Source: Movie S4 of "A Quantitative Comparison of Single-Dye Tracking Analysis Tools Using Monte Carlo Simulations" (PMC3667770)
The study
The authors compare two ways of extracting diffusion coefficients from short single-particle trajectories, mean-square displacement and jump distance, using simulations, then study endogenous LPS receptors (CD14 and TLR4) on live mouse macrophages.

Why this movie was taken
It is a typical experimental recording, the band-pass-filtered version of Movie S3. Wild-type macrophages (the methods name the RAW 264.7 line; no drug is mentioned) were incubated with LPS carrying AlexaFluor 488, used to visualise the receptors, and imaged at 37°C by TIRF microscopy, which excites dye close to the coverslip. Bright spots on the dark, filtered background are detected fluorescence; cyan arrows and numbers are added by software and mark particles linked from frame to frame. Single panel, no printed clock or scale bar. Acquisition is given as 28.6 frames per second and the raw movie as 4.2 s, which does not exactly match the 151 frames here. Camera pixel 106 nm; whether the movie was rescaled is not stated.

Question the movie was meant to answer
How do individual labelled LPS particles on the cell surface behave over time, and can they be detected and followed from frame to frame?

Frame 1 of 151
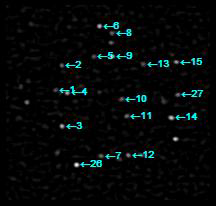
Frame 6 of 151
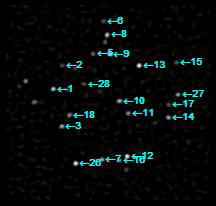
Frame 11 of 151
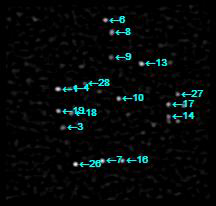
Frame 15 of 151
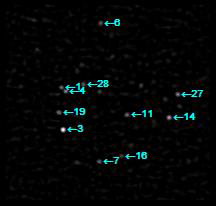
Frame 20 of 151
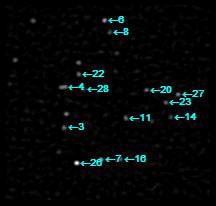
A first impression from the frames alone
One point on the lower membrane is lit three separate times: 15, then 39, then 71. Seen: 15 (frames 1-9), 39 (about 58-78) and 71 (about 125-142) have different numbers, but in the contact sheets they sit at the same place to within roughly 0.1-0.15 µm (using the scale in the notes). Gaps with little or no tracked signal separate them, each more than a second long. A faint spot is already there at frame 56. The notes treat these as three unrelated particles. Established: dyes can enter long dark states, and LPS can bind receptor clusters or stick to glass. Inference: this is either one ligand going dark for over a second, or a fixed site (receptor-rich patch, adhesion, endocytic site or glass defect) that is refilled. Chance should give a few two-way coincidences among about 77 tracks, but a three-way match this tight is much less likely. The site also acts as a position reference after 27 is lost, arguing against stage drift late in the movie.

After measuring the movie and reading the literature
Three lit spots share one thin track
What looked like one fixed point lit three times in one macrophage is a narrow track about 1 µm long near the cell edge: on each of three visits labelled LPS wanders back and forth along the same line and reaches the same outer limit; why it vanishes in between is untested.

Untested first: there is no membrane or phase image and no depth measurement for this cell, and no second cell movie. What the line is, and why the signal vanishes, are inferences.

The first reader saw particles 15, 39 and 71 light up at one place on the right of a macrophage, separated by dark gaps, and proposed a dye going dark or a refilled fixed site. The coincidence is real. In the raw movie 3 of 3 episodes lie on the same line to about 20 nm and stop at the same outer limit to about 30 nm. Shifting all tracks at random gives any such triple in 1.3% of runs, and a stuck neighbour shows no drift.

The place is not a point. In all 3 episodes the spot wanders back and forth along about 1 µm while hardly moving sideways, on axes within 4 degrees of each other. Sideways displacement is flat from the first step, while displacement along the line grows and then saturates. This removes the fixed site as the simple explanation.

The likely structure is a thin protrusion or fold, about 65%. Through one identical detector, 13 of 45 outer tracks here are strongly elongated against 3 of 115 in the simulated flat-membrane movie, and 29 of 45 against 37 of 115 point within 30 degrees of radial. But by site the support is modest: 8 of 24 sites are strongly elongated and 4 of those 8 are radial. Two other sites keep one line across episodes, one of them after a gap of only 4 frames.

The dark gaps may be excursions inward to where the membrane leaves the TIRF field, about 45%. At this site the spot dims inward, and 4 of 4 mid-movie exits and returns are at the inner end. This does not generalise: other elongated tracks split 9 to 9 in the direction of dimming, and 20 of 36 starts or ends are on the inner half. A faint track bridging the gaps was not established, and one ligand cannot be told from three.

The parts of the source paper that could be read treat the motion as flat two-dimensional diffusion and do not mention this; the pictures in its supplement could not be opened. Almost one-dimensional diffusion on filopodia and retraction fibres is known for viruses. This is a new case of a known kind, seen at one site, and a caution against reading track numbers as separate places or track ends as bleaching. A membrane dye in the same field would decide it.

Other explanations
(a) A dye going dark in place: against it, the spot moves inward before both mid-movie gaps and returns from inward; blinking may still contribute. As sole cause about 10%.
(b) Fixed patch, adhesion, endocytic site or glass defect being refilled: against it, about 1 µm of travel along a line in all three visits, while stuck particle 27 spreads 0.17 px. About 5%. A preferred tip (67% of detections beyond x=172.5) is compatible with a dead end.
(c) Chance overlap of unrelated 2D tracks: 1.3% by randomisation, Brownian axis ratio >6 below 1%. About 3%; the site was picked by eye, so these are optimistic.
(d) Row artefact (raw noise is correlated along x): against it, particle 27 is symmetric and other tracks lie at many angles. About 2%.
(e) Actin fence or adhesion edge on flat membrane: not excluded, about 15%.
(f) One ligand or several: undecided. Tip amplitudes 105, 95 and 91 fit both. The bridge search ranked 2-4 of 18 offsets; weak inward signal follows visit 1 (z 2.5-4.1, frames 14-30), none in gap 2.

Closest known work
NEAREST, PMC2518865 (opened, passages): HPV particles on HeLa filopodia and retraction fibres show 'random motion restrained by the width of protrusions to an almost 1-dimensional diffusion', with kymographs. Same motion; differs in cargo and cell, and had actin images. Left as new: LPS-receptor in a macrophage, and three visits to one line with one outer limit.
PMC6872175 (opened, passages): quantum-dot dopamine transporter on filopodia; mobility depends on topography. Different protein and cells.
PMC6325064 (opened, passages): simulations in which non-flat membrane makes Brownian motion look anomalous. Same caution; no LPS.
PMC7652837 (opened, keyword search): CD14 and TLR2 tracking in macrophages; no match for filopod, protrusion, elongat, ruffle or anisotrop.
PMC5077179 (abstract only): myosin 10 reaching filopodial tips.

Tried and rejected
Stage drift, row jitter and chance revisits were rejected as explanations. A blur and detection-bias null does not reproduce the dimming here; in slow frames it weakens to rho 0.42, p 0.013.
Went against my reading: dimming inward is not general (9 vs 9) and exits at the inner end are not general (20 of 36); one neighbour corridor is reversed, rho -0.8; strongly elongated sites are radial in only 4 of 8, and line reuse is 3 of 13, 2 of them convincing; no faint bridging track was established; latrunculin has no effect on D in Table 1. My earlier wording that several peripheral corridors are revisited, and that the inward exit explains most gaps, is narrowed accordingly. The cluster at 109, 53 also counts as a three-visit match at 4 px but is broad and bright, not a line.

